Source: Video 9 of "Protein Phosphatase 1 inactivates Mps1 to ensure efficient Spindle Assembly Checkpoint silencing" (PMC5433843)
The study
The authors use Drosophila S2 cells to ask how Mps1, a kinase that promotes the checkpoint delaying anaphase, is regulated during mitosis, and whether the phosphatase PP1-87B acts on it.

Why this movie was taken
It is one of a set of live recordings comparing cells with normal or mutant Mps1. Here the cells express EGFP-Mps1 K231A/F234A (green), altered in a putative PP1-docking motif and driven by the Mps1 cis-regulatory region, and mCherry-α-Tubulin (red, microtubules). BubR1, a checkpoint protein, is depleted by RNAi. Single panel; spinning disk confocal, each frame a maximum intensity projection, every 4 min. The printed clock runs from -12 to 780 min; time 0 is nuclear envelope breakdown. No scale bar is given.

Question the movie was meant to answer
How does a cell with this Mps1 mutant progress through mitosis when BubR1 is depleted, and how long does it take?

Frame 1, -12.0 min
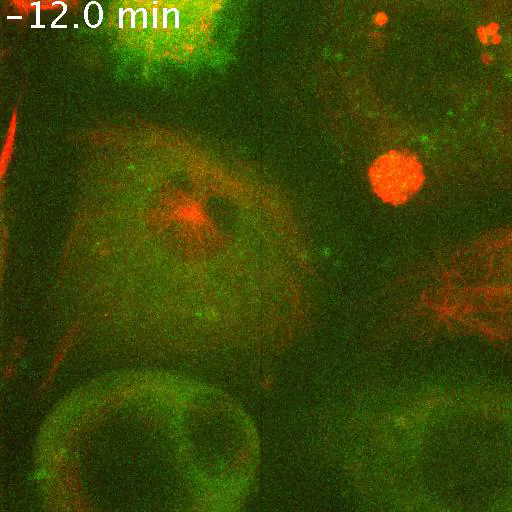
The central cell is a Drosophila S2 cell about 12 min before nuclear envelope breakdown, still assembling the microtubule organisation it will use to divide. In normal mitosis, Mps1 gathers at kinetochores that lack microtubules and promotes the recruitment of other checkpoint proteins. These assemble an inhibitor, containing BubR1, Mad2 and Cdc20, that restrains the APC/C, so cyclin B and securin persist until chromosomes are attached. PP1 opposes checkpoint kinases, and its docking on Mps1 may help switch Mps1 off. The K231A/F234A change should weaken that docking, while BubR1 RNAi removes part of the inhibitor itself. The experiment therefore asks whether altered Mps1 can still prolong mitosis when BubR1 is depleted; a short mitosis would suggest that any delay depends on BubR1.

For now, tubulin is concentrated in one radial focus, probably a centrosomal aster or two still unresolved ones. The focus lies over the nucleus, a large round area spanning roughly two fifths of the cell, from which EGFP-Mps1 is largely excluded; the small tubulin-poor patch beside the aster is part of it. EGFP-Mps1 fills the cytoplasm diffusely with a few small puncta, so the mutant kinase is still kept away from the chromosomes and no kinetochore-like cluster is evident. Chromosomes are unlabelled, so their state must be inferred. Neighbours differ widely in Mps1 level, and the intensely tubulin-positive round body nearby is probably cell debris.

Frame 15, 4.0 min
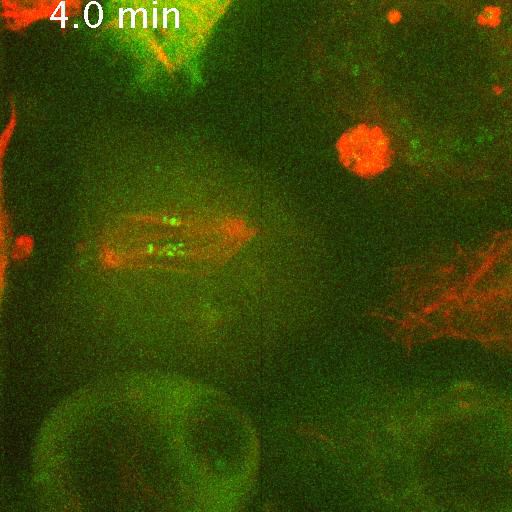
The cell has entered mitosis and built a bipolar spindle, and EGFP-Mps1 has loaded onto what are almost certainly kinetochores. The single tubulin focus resolved into two asters on opposite sides of the nucleus by -4 min, so it probably held two unseparated centrosomes. Motor and microtubule forces probably drove them apart.

At breakdown, Mps1 appears as discrete puncta at the rim of the young spindle, probably because kinetochores have just become accessible and few are stably attached. Recruitment here is therefore not abolished by the PP1-motif change or by BubR1 RNAi. By 4 min the spindle has lengthened, with fibres running to the puncta, which have drawn into two clusters near mid-spindle. The clusters lie on either side of the spindle axis rather than toward opposite poles, so this looks like congression, not anaphase.

Mps1 remaining on them suggests attachment is incomplete, or that the mutant is slow to leave. Whether the checkpoint can hold without BubR1 is still open.

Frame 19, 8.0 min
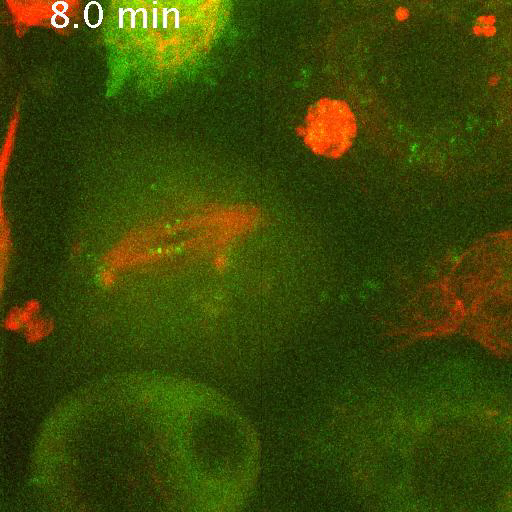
The kinetochores appear to be gaining microtubules and shedding Mps1, while the chromosomes probably stay near the spindle equator. The EGFP-Mps1 puncta are fewer and dimmer than at 4 min but remain in two groups at mid-spindle. The diffuse cytoplasmic signal is little changed, so bleaching alone is an unlikely cause. In human cells, microtubules can displace Mps1 from the Ndc80 complex, and something similar may operate here. If so, weakened PP1 docking does not completely block Mps1 removal, though the remaining puncta suggest unfinished attachment or slow release.

Tubulin now fills the spindle more densely, consistent with bundling into kinetochore fibres. One pole has broadened, and a compact tubulin focus sits to its side, probably a centrosome poorly tethered to the fibres' minus ends, or a split pole. Faint Mps1 near the opposite pole could be centrosomal or vesicular.

No poleward separation is visible, so the cell is still before anaphase; 8 min is too early to judge the checkpoint.

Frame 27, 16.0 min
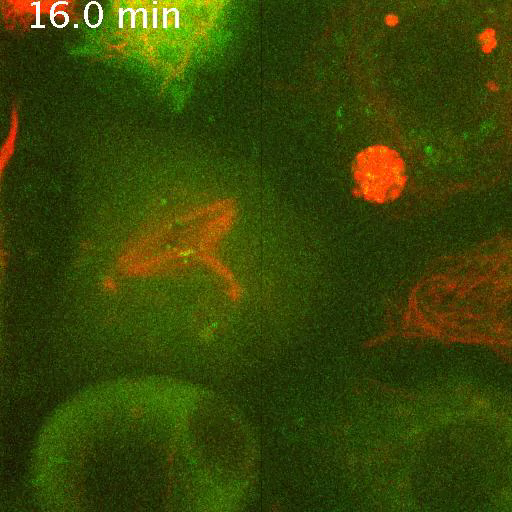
The spindle is losing its tie to its centrosomes and gaining a third pole. By 12 min the fibres form a spindle with two sharp ends, while the compact tubulin foci, probably the centrosomes, lie outside it: one just off its pole, the other well away from the body. This favours the poorly tethered centrosome I suggested earlier. In S2 cells, motors such as Ncd and dynein can focus fibre minus ends without a centrosome.

By 16 min a thick microtubule bundle joins the distant focus to mid-spindle, ending beside the brightest remaining Mps1 puncta. That centrosome has probably captured kinetochores or regained some kinetochore fibres, so some chromosomes may now be pulled toward a third pole.

Mps1 has faded on one flank but persists where the new bundle arrives, fitting local, unstable attachments better than a general failure to release. No poleward separation is visible, so the cell remains before anaphase; this duration alone does not demonstrate checkpoint arrest.

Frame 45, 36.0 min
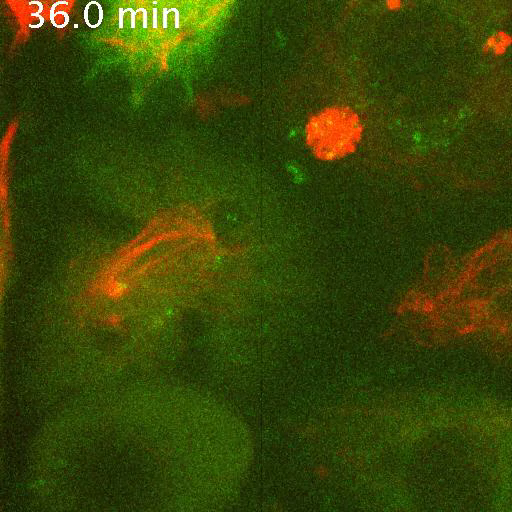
The cell has very probably left metaphase, about 24 to 28 min after nuclear envelope breakdown. Kinetochore Mps1 falls to about 6% of its 4 min level by 20 min, and one faint punctum remains at 24 min, while the cytoplasmic signal holds steady. This suggests that the last kinetochores attached and that weakened PP1 docking delayed release at most. The side bundle shortens but still makes a third corner, with the stray centrosome at its tip, through 24 min. A faint Mps1-poor band, probably the chromosomes, still crosses mid-spindle then.

By 28 min the spindle is about half as long again and made of parallel bundles, as in anaphase B, and the stray centrosome lies free against their flank. It then appears to travel along them toward one end, where two foci lie by 36 min. The cytoplasm is notched on opposite flanks at 32 min and more deeply at 36 min, probably a furrow ingressing around the tight, bent midzone array. A small rounded area poor in Mps1 and tubulin lies beyond each end of the array from 32 min, probably the two separated chromatin masses. One holds two Mps1 puncta at 36 min, perhaps residual kinetochore signal. Equal segregation cannot be judged without a chromosome label.

Such a prompt exit argues against prolonged arrest in this BubR1-depleted cell. In the study's Video 8, a cell with the same Mps1 mutant but BubR1 present enters anaphase only at 170 to 175 min, which fits a BubR1-dependent delay, although this compares single cells.

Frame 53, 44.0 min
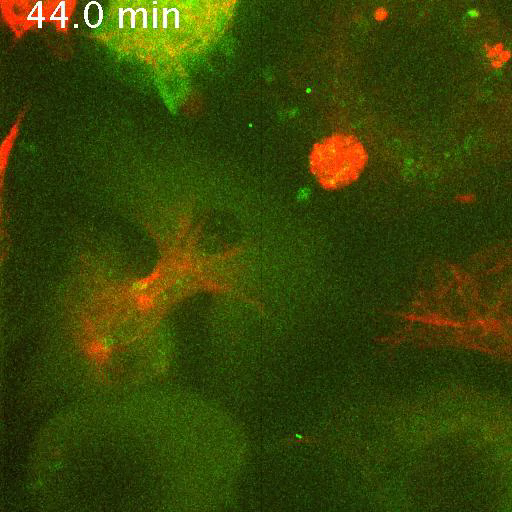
The cell is in cytokinesis: the cleavage furrow now squeezes the midzone microtubules, which supports the mitotic exit I inferred at 36 min. The furrow's two sides become clearer by 40 min and deepen by 44 min, probably through actomyosin ring contraction, but a broad tubulin-rich bridge still joins the daughters. Microtubules fan from this waist into one daughter and skirt a rounded area poor in both tubulin and Mps1, which continues from the one first seen at that spindle end and is probably a reforming nucleus. Its counterpart lies beside the tubulin focus in the other daughter. Mps1 puncta in the first area faded by 44 min, fitting loss from residual kinetochores.

The other daughter holds two tubulin foci, each near Mps1 puncta. They moved apart, one ending near the furrow and the other deeper in the daughter. Their positions link most simply to the stray centrosome that travelled along the midzone and to the centrosome that stayed at that pole. Both centrosomes were therefore probably inherited by one daughter, a plausible consequence of the earlier detachment, although 4 min sampling leaves room for separated centrioles instead. The fan daughter shows no obvious focus. Accurate chromosome segregation remains unverified.

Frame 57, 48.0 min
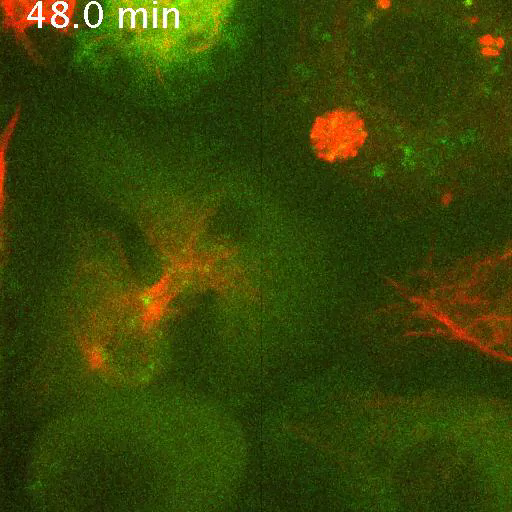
The furrow is closing and packing the midzone microtubules into a narrower intercellular bridge. The waist is clearly thinner than at 44 min, and tubulin there forms a short, dense band, as expected if the actomyosin ring squeezes antiparallel bundles toward a midbody. The daughters remain connected, so abscission is still ahead.

The tubulin focus near the furrow has merged with this band, with an Mps1 punctum still alongside. My reading of it as a centriole or centrosome is therefore less secure: it may have been the end of a midzone bundle. The deeper focus stays compact and is the better centrosome candidate.

In that daughter, tubulin and small Mps1 puncta now outline the rounded area more clearly, supporting a reforming nucleus. The puncta could be vesicles, residual kinetochores or Mps1 at the nuclear envelope, where it is reported in other cells. In the other daughter, the fan becomes more diffuse, probably as spindle microtubules give way to an interphase array.

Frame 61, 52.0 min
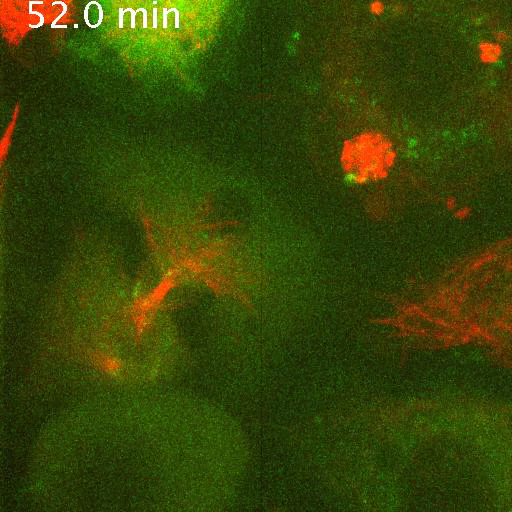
The daughters are compacting their shared midzone into a midbody-like bridge while rebuilding interphase microtubules on either side. The bridge's tubulin is now a straighter, slimmer, evenly dense rod, as expected if the closing furrow presses antiparallel bundles together and crosslinkers such as Feo/PRC1 and kinesins hold them. It still spans the waist, so abscission has not happened.

In the daughter without an obvious centrosome, microtubules now radiate from the bridge end as distinct fibres. This corrects my view that the fan was simply dissolving: these are probably midzone microtubules persisting or regrowing as the interphase array forms, which in S2 cells need not depend on a centrosome.

The single bright Mps1 punctum beside the bridge has given way to two dimmer ones flanking the waist, at roughly 60% of its brightness. They could be vesicles or Mps1 held briefly near the midbody; the frames do not decide. In the other daughter, the compact tubulin focus persists with Mps1 signal, still fitting a centrosome, but the nuclear outline is less distinct.

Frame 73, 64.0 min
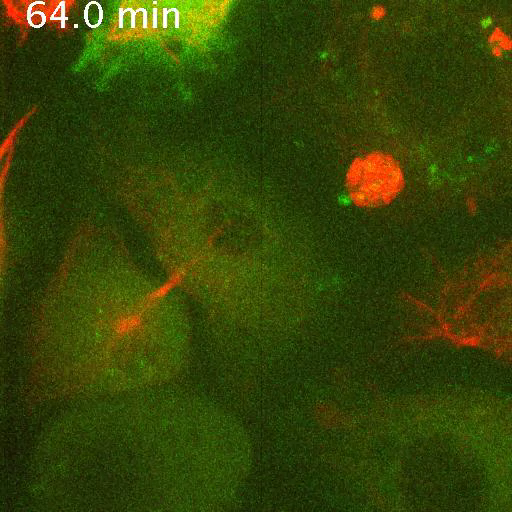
The daughters are settling into interphase on either side of a maturing intercellular bridge. The bridge tubulin thins to a slender rod by 64 min, consistent with furrow closure and midzone compaction, but it still spans the waist, so there is no sign of abscission. The daughters also spread and narrow the gap beside the bridge, as expected when cells re-adhere after mitotic rounding.

In the daughter without an obvious centrosome, the fan gives way to diffuse tubulin with a few fibres, probably as midzone microtubules depolymerise. The rounded area excluding Mps1 and tubulin is clearer there; it has persisted since spindle elongation at that end of the spindle, so it is probably the nucleus.

In the other daughter, a compact tubulin focus stands at the bridge's inner end from 56 min, while the deeper one fades by 60 min. The bridge-end focus lies close to where the furrow-side focus merged with the bridge, so it is probably the same body re-emerging, perhaps the stray centrosome, although gathered microtubule ends would look alike. The fading of the deeper focus fits a centrosome losing its mitotic microtubule-nucleating material. Mps1 is now mostly diffuse, with faint, probably vesicular puncta.

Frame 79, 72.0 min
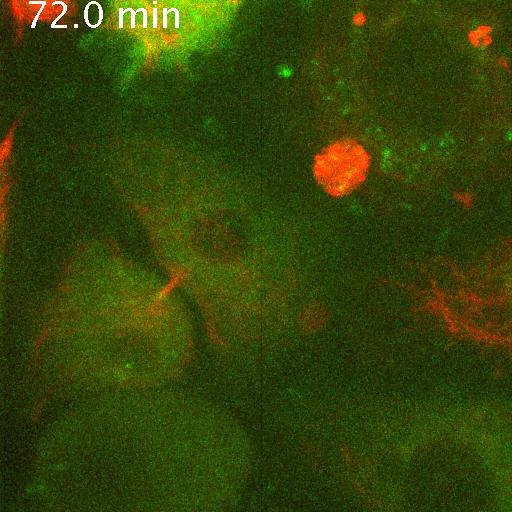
The daughters are finishing the change to interphase: leftover midzone microtubules are disassembling outside the bridge, while those packed inside it persist. The tubulin focus at the bridge's inner end spreads into a haze by 68 min and is nearly gone by 72 min, leaving a short, straight rod across the waist. Its loss could mean that gathered midzone ends depolymerised. An inactivating centrosome fits at least as well, because Drosophila interphase centrosomes usually shed pericentriolar material and nucleate few microtubules, and the study's Video 8 shows a bright tubulin focus beside the new nuclei fading in the same way after mitosis. The rod shows no break, so abscission is not evident.

The nucleus of the daughter that had the fan gains a sharper outline at 68 min and keeps it. The other daughter shows a fainter counterpart, with one or two Mps1 puncta over it, probably vesicular. Both daughters therefore probably have nuclei, though equal segregation is unproven. By 72 min, microtubule bundles also run along the daughters' margins, as in a peripheral interphase array.

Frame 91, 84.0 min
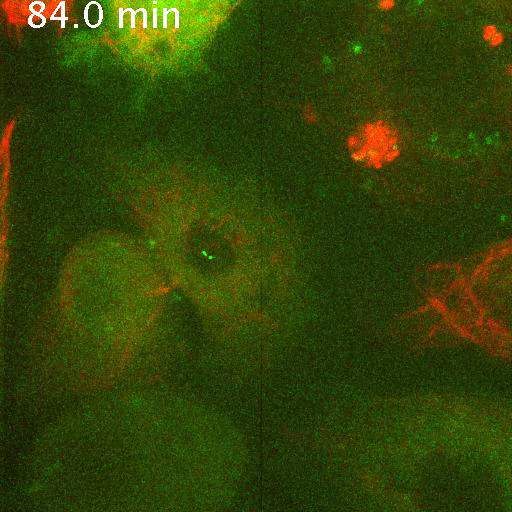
The daughters remain linked while their bridge microtubules thin out and their interphase organisation develops. The tubulin rod changes little through 76 min, then becomes thinner, tilted and shorter by 84 min, fitting midbody maturation and microtubule loss. Abscission could be approaching, but tubulin still reaches the junction and no cut is visible. The daughters also change shape, pressing together on one side of the bridge and opening a wedge on the other, probably as they re-spread.

In the daughter that had the fan, a fine tubulin mesh surrounds the nucleus, whose outline sharpens further. Two very bright Mps1 puncta lie within that outline at 84 min only; at 80 min there are just faint spots near its rim. They are as intense as the brightest kinetochores of early mitosis, and their sudden appearance at a single time point makes them doubtful as a structure. They could be vesicles passing above or below the nucleus, or a detector event, and without a spindle they do not indicate renewed checkpoint signalling.

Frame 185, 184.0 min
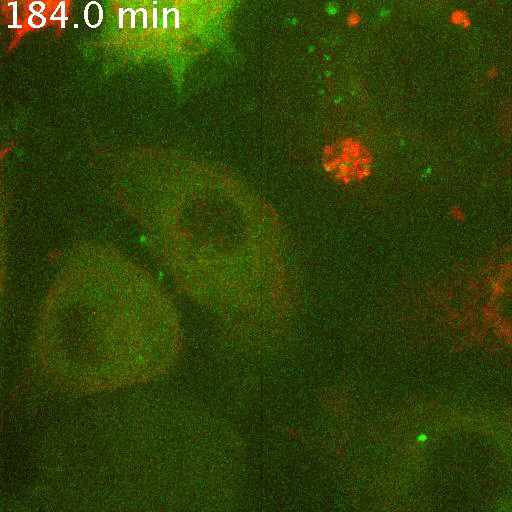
The daughters stay joined by a slowly thinning bridge while both take on the appearance of interphase cells. The bridge's microtubule rod remains denser than the surrounding cytoplasm until about 128 min. A fine tubulin link still crosses the waist after that, fluctuating in brightness, through 184 min, while dark gaps open on either side of it. Microtubule clearance usually precedes the final membrane cut, so this slow decline suggests that abscission is being prepared rather than finished; the movie has no membrane or midbody marker to show the cut. Two Mps1 puncta lie in the gap at 184 min, one close to the link, and could be vesicles or midbody-associated material.

In the daughter that had the fan, the nucleus enlarges, as expected of growth by import, and its sister's counterpart becomes distinct. Both exclude most Mps1 and tubulin, strengthening the case for two nuclei. Tubulin also lines both cell margins.

The bright Mps1 pair over the first nucleus is gone by 88 min, which favours a passing vesicle or a detector event over a lasting structure. Neither daughter re-enters mitosis.

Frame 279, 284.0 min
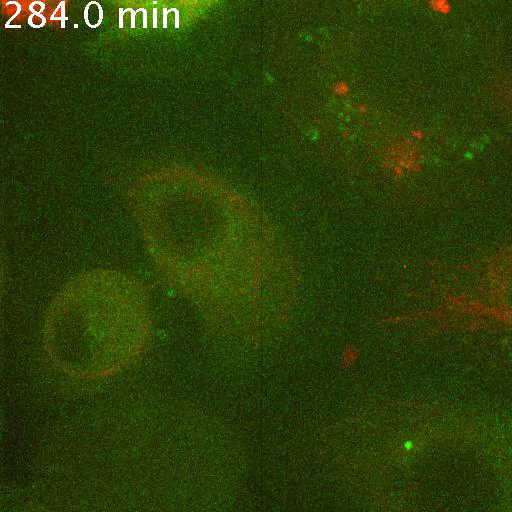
Both daughters stay in interphase, and the last microtubule link between them disappears, so abscission is probably completed in this interval. The fine tubulin strand across the waist can be followed until about 212 min. From then until about 268 min the cells only touch or nearly touch at the old bridge, and the gap there opens between 268 and 284 min with no distinct strand across it. Mps1 puncta sit at or beside the former bridge throughout, probably as vesicles or midbody remnants, though a thin membrane link cannot be excluded.

The daughter that had the fan draws in its pointed extension, while its sister gradually becomes rounder and covers less area, probably through weaker adhesion or cortical contraction. This is not mitotic rounding: both nuclei still exclude most tubulin and Mps1, no spindle or kinetochore cluster forms, and tubulin lines the margins. The sister's nucleus lies near its outer edge.

The granular tubulin-positive body disappears from the imaged depth and returns among a neighbour's Mps1 puncta. It may be engulfed debris rather than free debris, since S2 cells are phagocytic and mCherry survives lysosomal acid better than EGFP.

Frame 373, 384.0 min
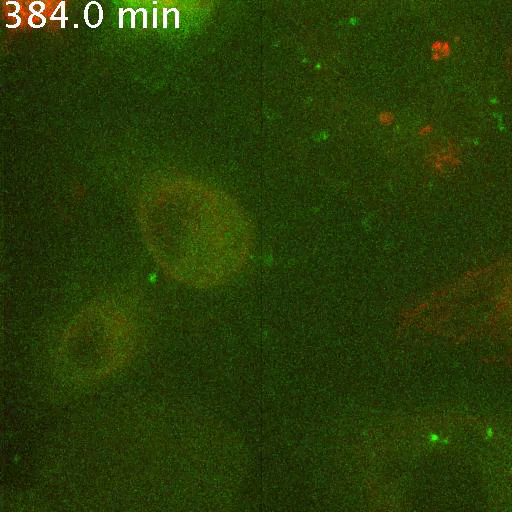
Both daughters remain in interphase while their cell bodies change shape. The daughter that had the fan keeps its tapered form until 348 min, then draws in its tail and is compact by 368 min. This probably reflects cortical contraction or local loss of adhesion. Its nucleus becomes less distinct, but no asters, spindle or kinetochore-like Mps1 cluster appears, so this is not mitotic entry.

The sister leans toward it at 300 to 316 min, nearly closing the gap, then separates again. From 348 min its tubulin forms a smaller ring close around the nucleus, with faint Mps1 signal extending beyond it. I earlier read its tubulin ring as the cell margin and its smaller area as shrinkage; here the ring is probably perinuclear, and the cell may be flattening into a thin lamella, although a change in imaged depth could contribute.

A bright Mps1 cluster appears at the fan daughter's edge by 292 min and stays there, shifting along it toward the sister, while a second punctum nearer the old bridge comes and goes. This mobility fits vesicles, though a midbody remnant is possible. No tubulin bridge returns, consistent with completed abscission.

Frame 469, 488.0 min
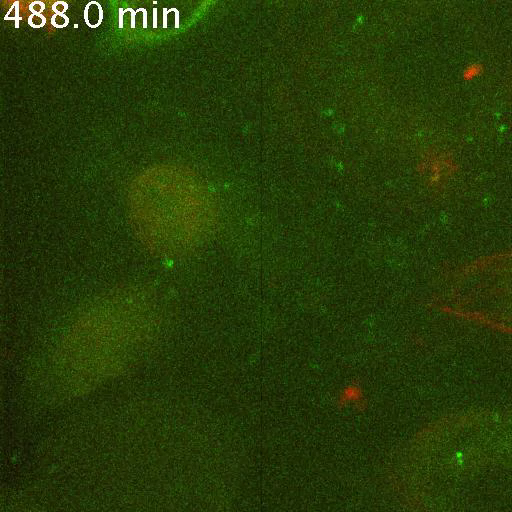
Both daughters probably remain in interphase, but their nuclei drop out of view, most likely because the cells round up or shift height relative to the imaged depth. The sister loses its nuclear outline by 400 min and the fan daughter by 420 min, leaving diffuse tubulin and Mps1 across each cell. Nuclear envelope breakdown could also mix these pools, but no asters, spindle or kinetochore-like Mps1 cluster follows over the next hour, and re-entry this soon would be unusual for S2 cells. A neighbour's Mps1-rich rim sharpens meanwhile, consistent with changing depth.

The fan daughter becomes rounder and covers less area by 488 min, probably through reduced spreading. The sister's visible area shrinks by 452 min, then broadens and elongates. This reversal weakens my earlier suggestion that it was flattening into a lamella.

The Mps1 punctum stays with the fan daughter's edge facing its sister, so a retained midbody remnant remains plausible, though without a midbody marker a vesicle is equally possible.

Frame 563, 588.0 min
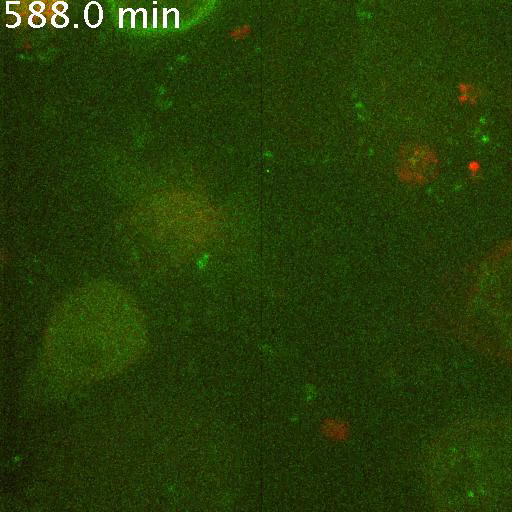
Both daughters remain in interphase, still changing shape without re-entering mitosis almost ten hours after envelope breakdown. The sister draws in its elongated body by 520 min, leaving a rounded cell with a short tail, probably through cortical contraction and altered adhesion. From about 524 min an area poorer in Mps1 lies off-centre within it, clear by 528 min and fluctuating afterwards. If this is its nucleus, the earlier loss of the outline reflected cell height or imaged depth, not envelope breakdown.

The fan daughter's tubulin contracts into a smaller core from 536 min, with faint Mps1 haze beyond it, and its margin is blurred by 588 min. It may be spreading thinly around a perinuclear core, or shifting out of the imaged depth.

Its Mps1 punctum brightens, resolves into two or more spots and by 588 min lies farther round the edge. This mobility slightly favours vesicles over a fixed midbody remnant. The brief tubulin-positive rod at 568 min lies outside both daughters, so it is probably debris, not a spindle or bridge.

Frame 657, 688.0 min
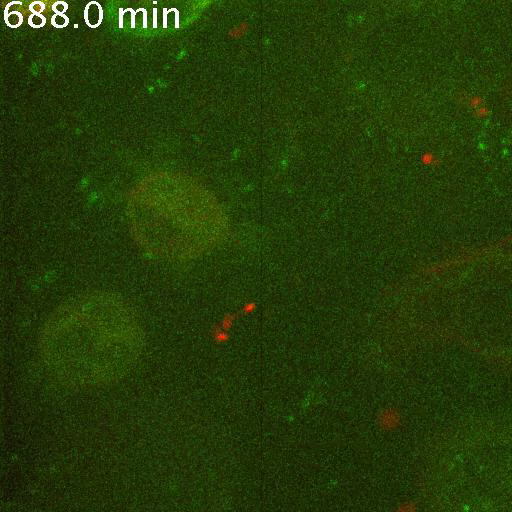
Both daughters remain in interphase more than eleven hours after envelope breakdown, with no aster, spindle or kinetochore-like Mps1 cluster. The fan daughter's core regains a distinct margin by 652 min, with tubulin along its rim and a faint darker area inside that may be the nucleus. Mps1 haze still extends beyond it, supporting a thin lamella around a thicker perinuclear body, although shifting height or imaged depth probably caused some of the earlier blur. The sister draws in its tail and is nearly round by 688 min. Its off-centre dark area makes an interphase nucleus likelier than mitotic rounding.

Mps1 spots stay near the fan daughter's edge but vary in position and brightness, again favouring vesicles.

A neighbour extends a tapered process lined with microtubules, probably through spreading. The granular tubulin body fades by 636 min, when a similar one briefly appears elsewhere; if it is the same one, drifting debris fits better than my engulfment suggestion. The beaded tubulin string at 688 min lies outside both daughters and is probably debris too.

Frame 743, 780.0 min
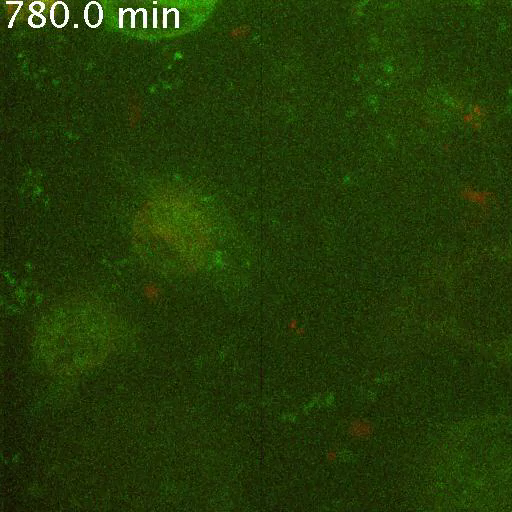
Both daughters end the recording in interphase, 13 hours after envelope breakdown, with no aster, spindle or kinetochore-like Mps1 cluster. The fan daughter's off-centre dark area, poor in tubulin and Mps1, is clear from 700 to about 748 min, strengthening its reading as a nucleus. Its margin blurs again by 780 min, while Mps1 haze persists around it, probably a thin lamella. The sister loses its roundness, becoming angular by 716 to 748 min before partly rounding again, probably as its cortex and adhesions rearrange.

Mps1 spots gather again on the fan daughter's flank, neither toward nor away from its sister, from about 732 min. Similar clusters lie between cells, so vesicles in thin lamellae or shed material fit better than a midbody remnant. The tubulin spot between the daughters at 780 min forms no bridge and is probably debris.

This mutant Mps1 cell thus exited mitosis promptly, about 24 to 28 min after envelope breakdown, without sustained arrest. In the study's Video 8, a mutant cell with BubR1 present waited until 170 to 175 min, so the result fits a BubR1-dependent delay, but single cells cannot establish it.

